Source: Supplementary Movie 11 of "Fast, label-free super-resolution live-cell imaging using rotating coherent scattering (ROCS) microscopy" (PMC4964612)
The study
The authors image unlabelled cells with laser light (488 nm) that strikes the coverslip at a shallow angle, in total internal reflection, and circles through 360° during each camera exposure. The reflected beam is blocked, so the camera collects only scattered light (dark field). They apply this to J774 mouse macrophages and helical bacteria.

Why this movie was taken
It is one of four movies made to check whether speckle changes in such recordings could be artefacts of the optical components. Living and fixed J774 cells were each filmed with the circling beam and with the beam held at one angle. This one shows a fixed J774 cell with the circling beam. There is no dye: grey level is scattered light, which reports local refractive index changes near the coverslip. Single panel; exposure 50 ms, stated camera rate 20 Hz. The printed clock runs from 0.00 to 5.00 s over 51 frames, about 0.1 s apart. Scale bar 5 µm.

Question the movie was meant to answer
In a fixed cell, does the speckle pattern or any other part of the image change over time, and if so where?

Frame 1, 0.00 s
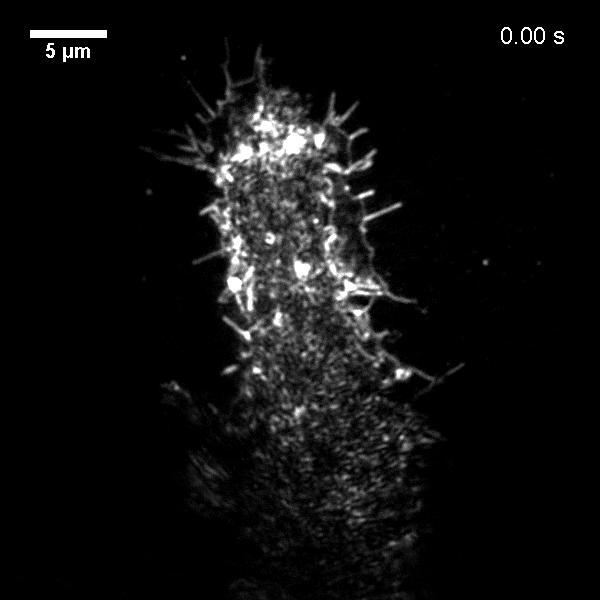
This J774 macrophage has been chemically arrested, so its cortex, protrusions and organelles should be held where they were at fixation. In a living macrophage, actin polymerises at filopodial tips and flows rearward through the cortex, myosin pulls on the network, and motors carry vesicles and endosomes. Each of these shifts local refractive index, and so the scattered light, within tenths of a second to seconds. Fixation cross-links or precipitates proteins and ends ATP-driven work. Any change over the next five seconds should therefore come from passive thermal motion of poorly anchored parts or from the optics.

The preserved anatomy is still that of an adherent, exploring cell. Slender filopodia, some branched and roughly 1–5 µm long, project from the flanks and fan out around one end. Thin edge membrane spans their bases along one flank. Behind the fan lies a cluster of strong scatterers, probably dense vesicles or folded membrane, and a small ring in the cell body may be a vesicle seen by its rim. Fine speckle fills the body, where many unresolved structures scatter together. Toward the opposite end it becomes dimmer and streakier, perhaps because the cell lifts off the glass there. One frame cannot yet show which parts are truly immobile.

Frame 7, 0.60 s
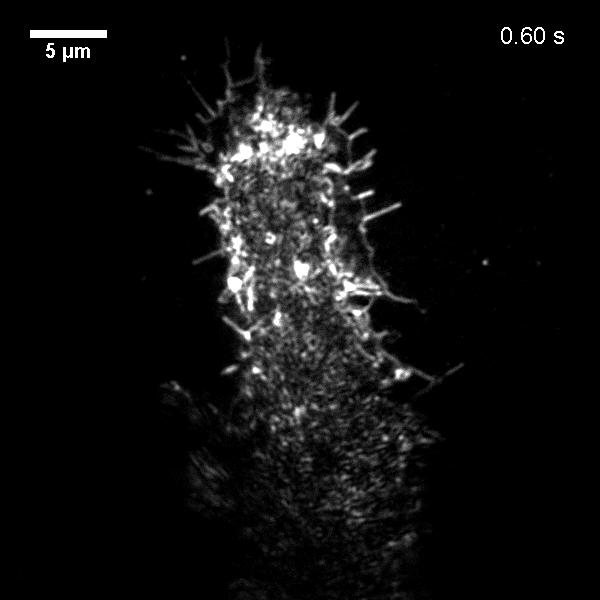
The arrested cell holds its architecture: over 0.6 s no filopodium visibly extends, retracts or swings, and the strong scatterers behind the fan and the ring-shaped body keep their places. Still filopodia say little about fixation. A tip growing at 0.1 µm/s would barely advance in this time, and most adherent filopodia of living J774 cells also look static when filmed by this method (PMC8975811). The vesicle-like bodies tell us more, since motor-driven cargo can cover several tenths of a micrometre in 0.6 s.

The change that does occur is collective. Weak scatterers across the whole rear brighten by about 6% in the first 0.1 s, then fade to about 6% below their starting level, while the front of the body stays within about 1%. Structures spread over some 14 µm are unlikely to rearrange in step within 0.1 s. Either the light reaching a rear lifted off the glass varies, or the stiffened rear rocks by nanometres toward and away from the glass. The grains themselves largely keep their pattern.

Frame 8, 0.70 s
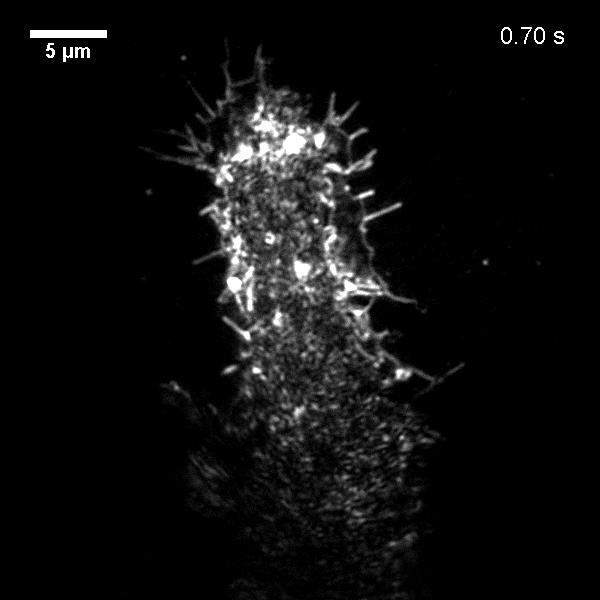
The fixed cell again shows no directed movement. Over 0.1 s the flank filopodia keep their lengths and angles, and the strong scatterers, the ring-shaped body and the edge membrane stay within about 10 nm of their places.

Yet the scattering pattern changes everywhere at once, more than between the earlier neighbouring frames. Filopodia, edge membrane and interior grains alter together, at the front and the rear alike, while the rear's total brightness hardly changes. The tiny loop in the fan and the faint ring in the body take part in this and keep their outlines. Vesicles or membrane jiggling separately should change at different moments. A change shared by filopodia and cell interior within 0.1 s points to the optics, perhaps to the circling beam lighting the cell less evenly from all sides during one exposure or to a slight focus shift. It is not good evidence that fixation left particular structures loose, so the view that the filopodia are held still stands.

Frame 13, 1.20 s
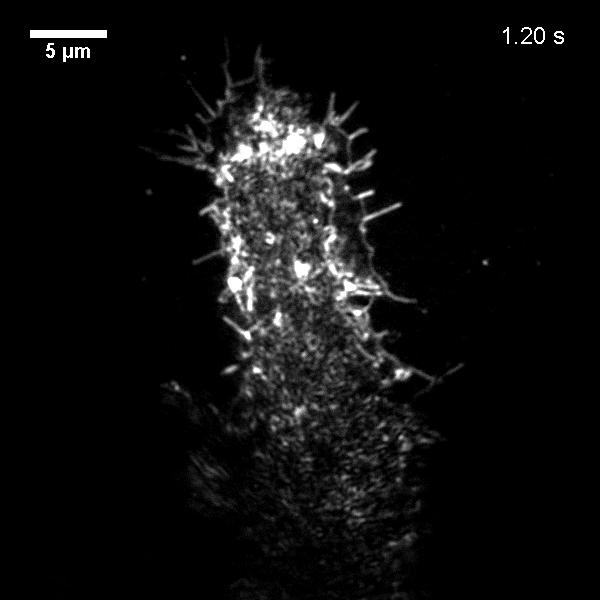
The fixed cell stays mechanically arrested. Over 0.5 s the filopodia hold their lengths, branch points and angles, and the edge membrane and strong scatterers keep their places, so neither protrusion nor vesicle transport is visible.

In mid-body, behind the strong scatterers, weak grains vary in brightness without travelling in any direction. A small ring there, about 0.7 µm across, is present throughout with its centre clearly darker than its rim. It therefore did not vanish and re-form, and a vesicle or a stable particle cluster is more likely than a chance pattern. Across the rear, weak scatterers fade together by about 5% while the front of the body holds steady, so this is a shared change and not separate rearrangements.

Poor fixation could in principle leave some material loose: formaldehyde alone can leave membrane proteins mobile, while adding glutaraldehyde immobilises them (PMC5051640). The fixative used here is not stated. Nothing in this interval picks out one structure as loose, and the faint grain-to-grain variation is about what detection noise would give.

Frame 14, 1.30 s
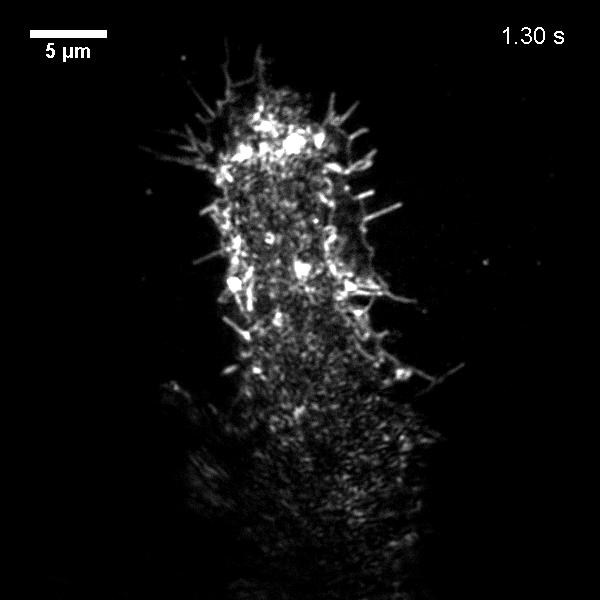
The fixed macrophage's framework stays locked while its whole scattering pattern changes at once, the strongest change between neighbouring frames so far. In 0.1 s the filopodia on both flanks, the edge membrane and the interior grains alter together, with nothing displaced by more than a few nanometres. The small mid-body ring looks patchier, with less contrast between centre and rim, but it remains at its place. The brighter elongated scatterer nearer the flank dims by about 6% without dividing.

Because these changes coincide with one in protrusions on the far side of the cell, they need no loosely fixed vesicle at either site. The direction or focus of the light probably changed slightly and altered interference throughout the cell. Weak scatterers across the rear also lose about 3% of their brightness together. Scatterers that outshine their neighbours are less altered by interference, so their steadiness does not prove they are better fixed.

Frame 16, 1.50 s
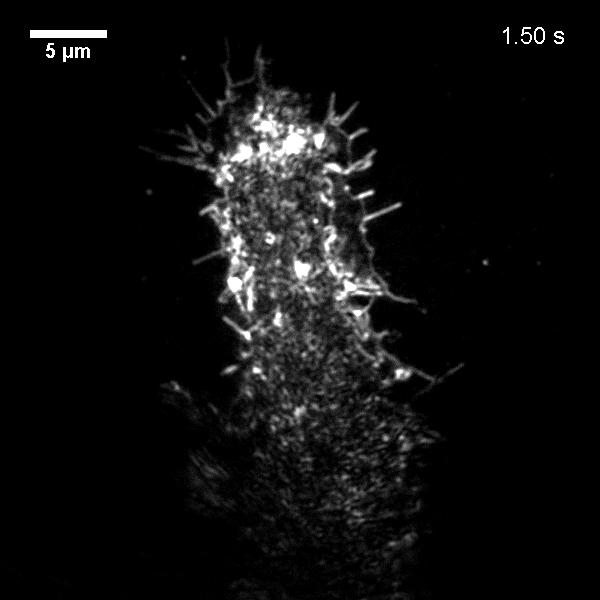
The fixed macrophage shows no directed movement over these 0.2 s. The flank filopodia, edge membrane and brightest scatterers hold their positions, with no sign of protrusion or cargo transport.

The scattering pattern that changed across the whole cell at 1.30 s swings back within these 0.2 s, again at the front and the rear together. The mid-body ring regains its contrast as part of that return, which supports a fixed structure whose appearance depends on the light. The tiny loop in the fan keeps the outline it had before. A faint thread seems to run from the large mid-body scatterer toward the flank. With the actin machinery arrested, no filament is likely to have grown in 0.2 s, so a fixed fold or a row of grains, lit slightly differently, is more plausible.

Weak scatterers across the rear dim a little and then recover by about 5% together. The elongated scatterer nearer the flank is back to its usual brightness, with no change in outline.

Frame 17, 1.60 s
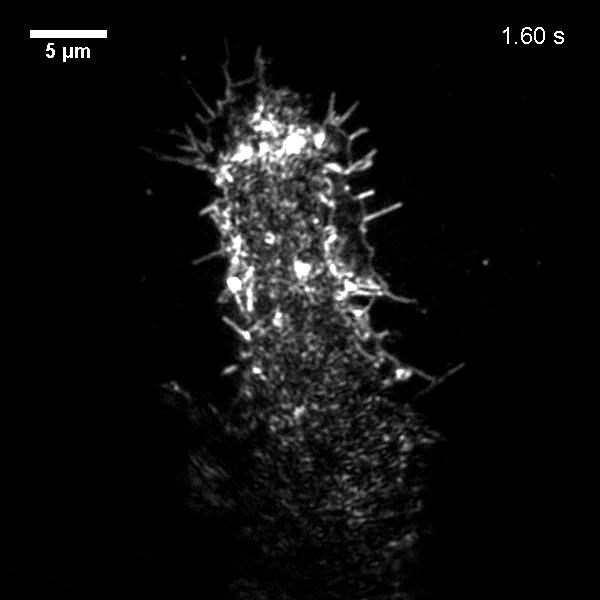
The fixed macrophage shows no directed movement in this 0.1 s: the flank filopodia, edge membrane and strong scatterers stay in register, and the brighter ring-shaped body keeps its place.

The scattering pattern shifts abruptly across the whole cell again, as it did at 0.70 and 1.30 s, in filopodia and interior together. The fading of the faint thread near the large mid-body scatterer falls within this shared change, so it neither proves nor excludes a cross-linked filament or fold at that site. The elongated scatterer nearer the flank dims by about 6% at the same moment. Its repeated dimming in step with the rest of the cell argues against a separate cause there.

At the rear flank, the bright spot beside the folded edge membrane keeps the notch on one side that it has had throughout, so no membrane has opened. Nothing here points to resumed actin assembly or transport.

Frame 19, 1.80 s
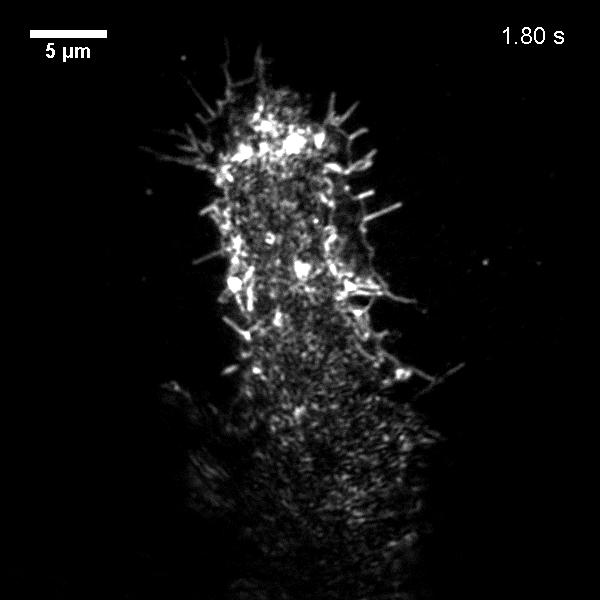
The fixed macrophage remains structurally arrested, but its rear brightens as a unit. Between 1.70 and 1.80 s weak scatterers over the whole rear gain about 10% in brightness together, while the front of the body changes by about 1%. The central spot, the pair of grains near the rear flank, the branched filopodium and the folded membrane just ahead of them all keep their places. Cortical flow would carry neighbouring grains along together. A gain in brightness without displacement therefore argues against any remaining actin-myosin transport.

The rear is where the cell may lift off the glass. Material there sits in the weak outer part of the evanescent light, so a small change in beam angle would brighten or dim all of it. A nanometre tilt of the cross-linked rear toward the glass would look similar, and this movie cannot tell the two apart. Independent jiggling of many particles would not produce such a coherent rise. The notched bright spot beside the folded membrane is unchanged.

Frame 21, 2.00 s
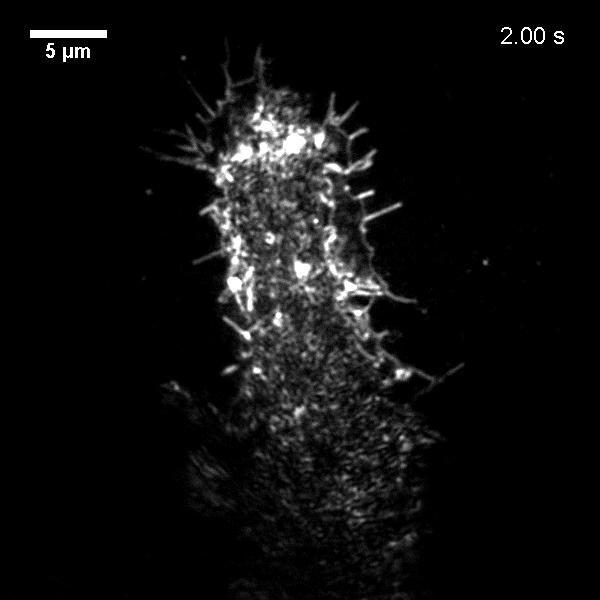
The fixed macrophage shows no directed change over this 0.2 s. Filopodia, edge membrane and vesicle-like scatterers stay in register. After about 2 s, a tip growing at 0.1 µm/s would have advanced roughly 0.2 µm and should be visible, though slower growth could be missed. Since adherent filopodia in living J774 cells can be equally still, this shows stable protrusions more than it shows fixation.

The rear's brief brightening reverses: weak scatterers there lose about 7% together, while the front of the body stays level. A rise and fall within 0.3 s, without displacement, fits varying light or a slight rocking of the rear better than any rearrangement of its contents. The elongated scatterer nearer the flank keeps one outline throughout and does not split. The notched spot beside the rear folded membrane also keeps its shape, as a cross-linked structure should.

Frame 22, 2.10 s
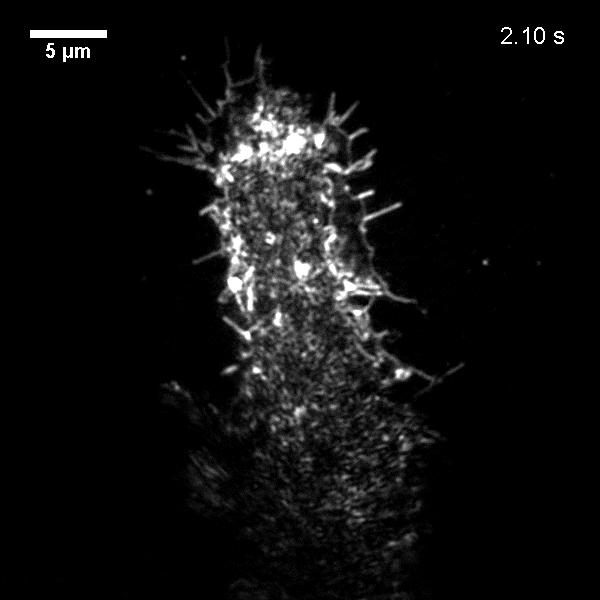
The fixed macrophage shows no directed change in this 0.1 s. Its filopodia, edge membrane and strong scatterers stay in register. Weak scatterers across the rear brighten together by about 5%, with no shared direction of travel that would suggest cortical flow.

Along with this, the fine pattern shifts modestly across the whole cell, in the front and the rear at once, so the light is a likelier source than separately jiggling particles. The elongated scatterer nearer the flank keeps its outline, and the mid-body ring keeps its dark centre while grains around it vary. The ring's persistence favours a real, immobilised vesicle or particle cluster over a chance pattern. The central rear spot holds both its position and its brightness.

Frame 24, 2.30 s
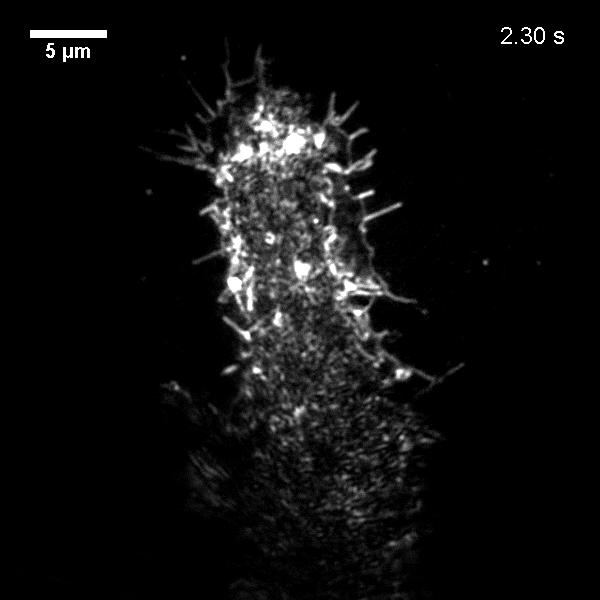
The fixed macrophage remains arrested over these 0.2 s. The filopodia along both flanks, the folded edge membrane and the strong vesicle-like scatterers stay in register, with no protrusion, retraction or cargo movement. The central rear spot and the pair of grains near the rear flank also keep their places, so the rear material is not flowing as a sheet.

The rear does dim, losing about 7% of its scattered light together, while the front of the body stays within about 1%. Such coherent dimming without movement again fits slightly less light reaching a lifted rear, or the rear tilting away from the glass by nanometres. The mid-body ring keeps its dark centre and closed outline through this interval, so the dimming behind it does not reflect loss of a vesicle. Weak grains vary in brightness about as detection noise would make them, without any one standing out as loosely held.

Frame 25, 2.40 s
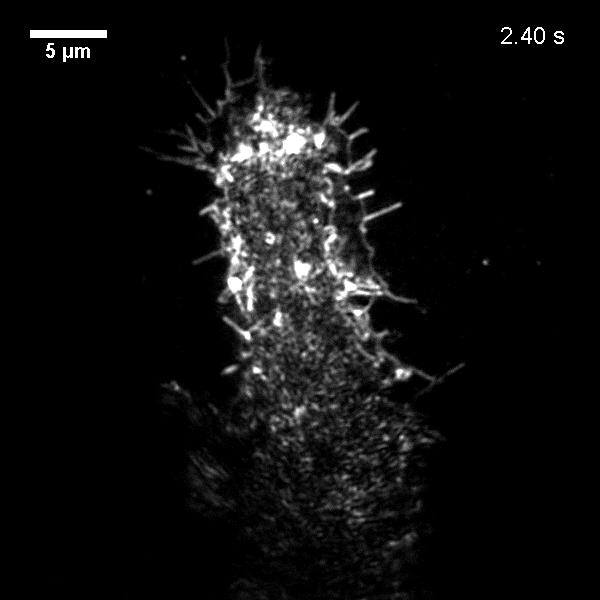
The fixed macrophage again shows no sign of active movement in this 0.1 s. The flank filopodia, the folded edge membrane with its dark gap, and the strong scatterers stay in register, and the notched spot beside the rear fold keeps its place and shape.

The inner arm running from the V-shaped filopodial base on one flank toward a nearby bright scatterer also stays as continuous as before, with both ends fixed. It always has a weak stretch near the scatterer, probably where the process is thinnest or farther from the glass. The mid-body ring keeps its outline. The clearest change is collective: weak scatterers across the rear brighten by about 7% together around the unmoved central spot, while the front of the body holds steady. That coherence points to the light reaching the rear, or to a slight tilt of the rear as a unit, and not to passive jiggling of separate particles.

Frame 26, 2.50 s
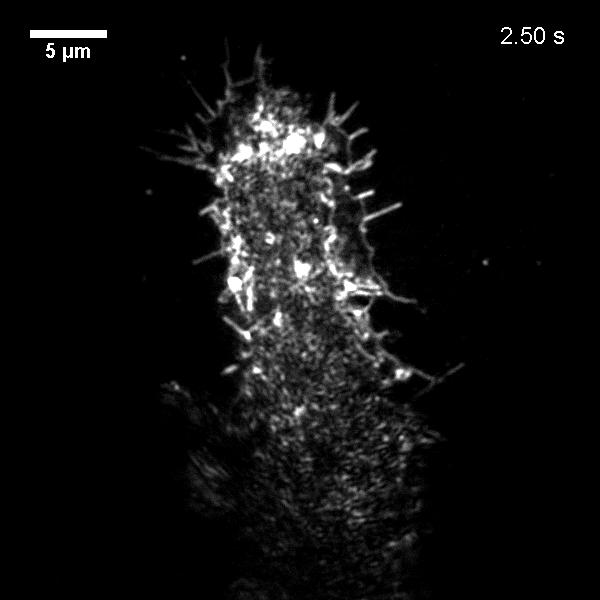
The fixed macrophage shows no active movement in this 0.1 s. The filopodia, the folded edge membrane with its dark gap, and the brighter vesicle-like scatterers stay in register, and the notched spot beside the rear fold keeps its shape. Nothing extends, retracts or is carried along.

The rear brightens further as a unit, by about 6%, to almost the level it had at 0.10 s. The central rear spot shares in this and is about 10% brighter at the same site, while the front of the body does not change. The recurrence of the same coherent brightening and dimming shows that it is a fluctuation and not a progressive change in the fixed material. Varying light at a rear held off the glass, or slight rocking of the whole rear, could each cause it. The inner arm at the V-shaped filopodial base and the mid-body ring are unaltered.

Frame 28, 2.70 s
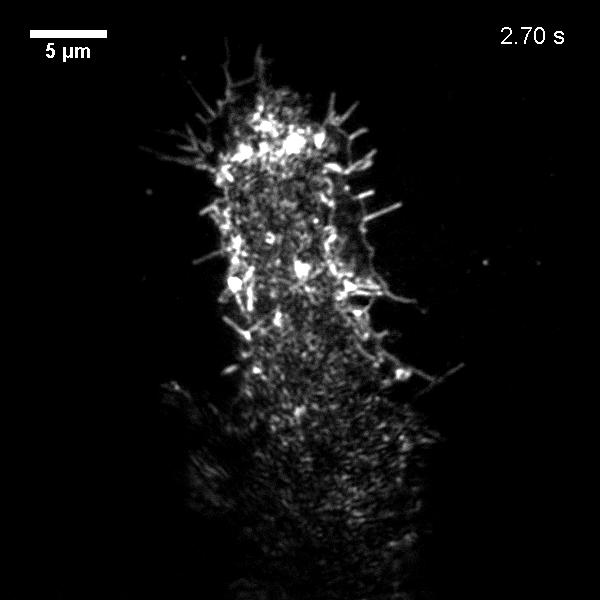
The fixed macrophage shows no active movement over these 0.2 s. The filopodia, the folded edge membrane with its dark gap, the notched spot beside the rear fold and the strong scatterers all stay in register. The inner arm at the V-shaped filopodial base also remains traceable to its neighbouring scatterer.

Much of the weaker material holds its place too. The mid-body ring can be followed throughout, and the row of grains along the rear flank and the oblique streaks on the opposite side recur at the same sites. The rear speckle therefore comes mostly from immobilised structure.

On top of this, the whole rear dims by about 10% together, undoing the brightening just before it, while the front of the body stays level. Nanometre jiggling of separate, poorly cross-linked particles would not dim them in step. A change in the light reaching the rear, or a slight tilt of the rear away from the glass, remains the better explanation.

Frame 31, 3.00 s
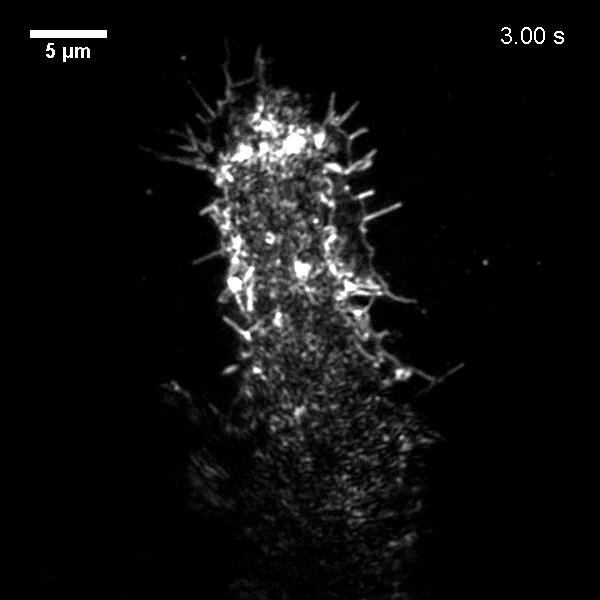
The fixed macrophage shows no directed change over these 0.3 s, and the immobility of its protrusions is now better supported. No flank filopodium visibly changes in length or angle. Across the roughly 3 s followed so far, a tip growing at 0.1 µm/s would have advanced about 0.3 µm, which should be visible here, although much slower growth could escape notice. The folded edge membrane with its dark gap, the notched spot beside the rear fold and the inner arm at the V-shaped filopodial base all persist.

The mid-body ring stays at one site with its dark centre throughout, so a fixed structure lies there, whether a vesicle or a stable cluster of particles.

Weak rear scatterers lose about 8% of their brightness together around the unmoved central spot, while the front of the body holds steady. Their pattern is kept even as it dims, which again suggests changing light or a tilt of the rear, not motion of individual particles.

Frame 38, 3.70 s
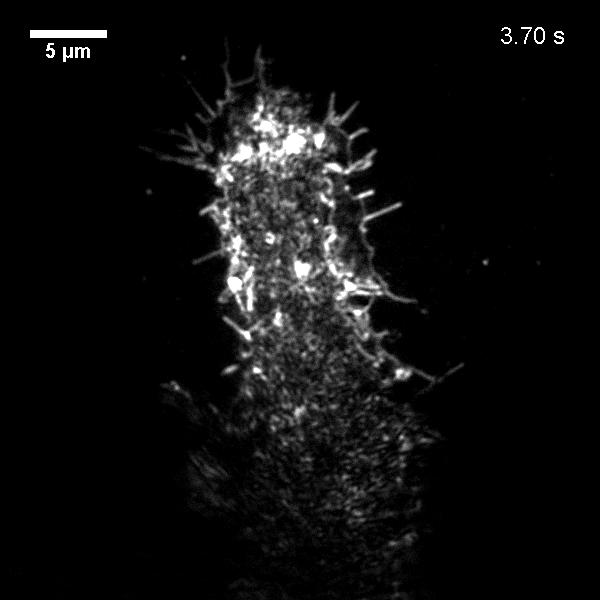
The fixed macrophage shows no directed change over this longer step of 0.7 s, a more demanding test for transport than the earlier short ones. Motor-driven cargo in living cells, often moving at about 0.5–1 µm/s, would have travelled some 0.4–0.7 µm. Yet the brighter ring-shaped body, the compact spot near the inner edge fold and the large mid-body scatterer all keep their places. The flank filopodia, the folded edge membrane with its dark gap and the inner arm at the V-shaped filopodial base are also unchanged.

The speckle pattern at the two ends of this interval matches about as well as neighbouring frames do. Freely diffusing particles, or a living cortex still remodelling, would make it drift further from its start as time passes. What builds up is therefore close to nothing, and the remaining grain-to-grain variation behaves like detection noise over a static pattern. The rear's shared brightness rises by several percent around 3.20 s and falls again by 3.50 s, without any displacement. The mid-body ring stays at its site.

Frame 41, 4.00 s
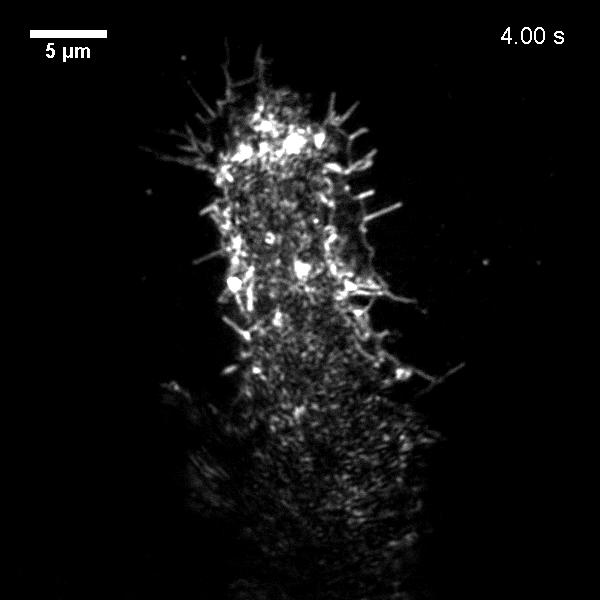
The fixed macrophage's framework stays arrested over these 0.3 s. Flank filopodia, the folded edge membrane with its dark gap, the inner arm at the V-shaped filopodial base and the large mid-body scatterer all keep their places, so nothing suggests protrusion or transport.

The rear brightens as a unit by about 9%, most of it in the last 0.1 s, and its speckle keeps the same pattern and grain size as it does so. At 4.00 s the scattering pattern also shifts modestly across the whole cell, in front and rear together. The mid-body ring loses a little contrast in step with this, and the brighter ring-shaped body is unchanged, with its usual gap on one side. Independently jiggling vesicles or membrane should alter scattered light patch by patch. Changes shared by the whole rear or the whole cell, with landmarks unmoved, point to the light or to a slight tilt of the specimen.

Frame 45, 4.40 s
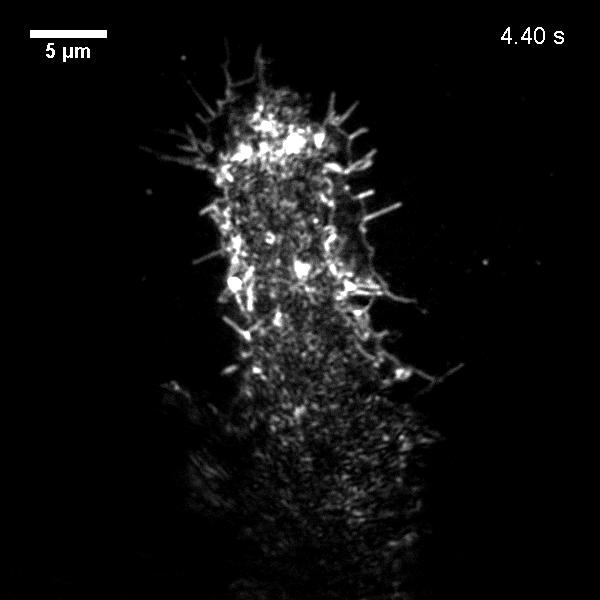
The fixed macrophage stays mechanically arrested over these 0.4 s. The flank filopodia, the folded edge membrane with its dark gap, the inner arm at the V-shaped filopodial base and the large mid-body scatterer all keep their places, so neither protrusion nor vesicle transport is visible. The brighter ring-shaped body also persists at its site with its gap on the same side, as expected of a trapped vesicle or particle cluster rather than one breaking up.

Fine threads fanning out behind the large mid-body scatterer recur at the same sites. Their persistence makes fixed membrane folds or filaments likely there, rather than chance interference.

Weak scatterers across the rear dim together by about 5%, while the front of the body changes by 1–2%. Neither they nor the mid-body grains move in a shared direction, and nothing builds up from frame to frame. The coherent dimming again fits varying light or a slight tilt of the rear better than separate particles jiggling.

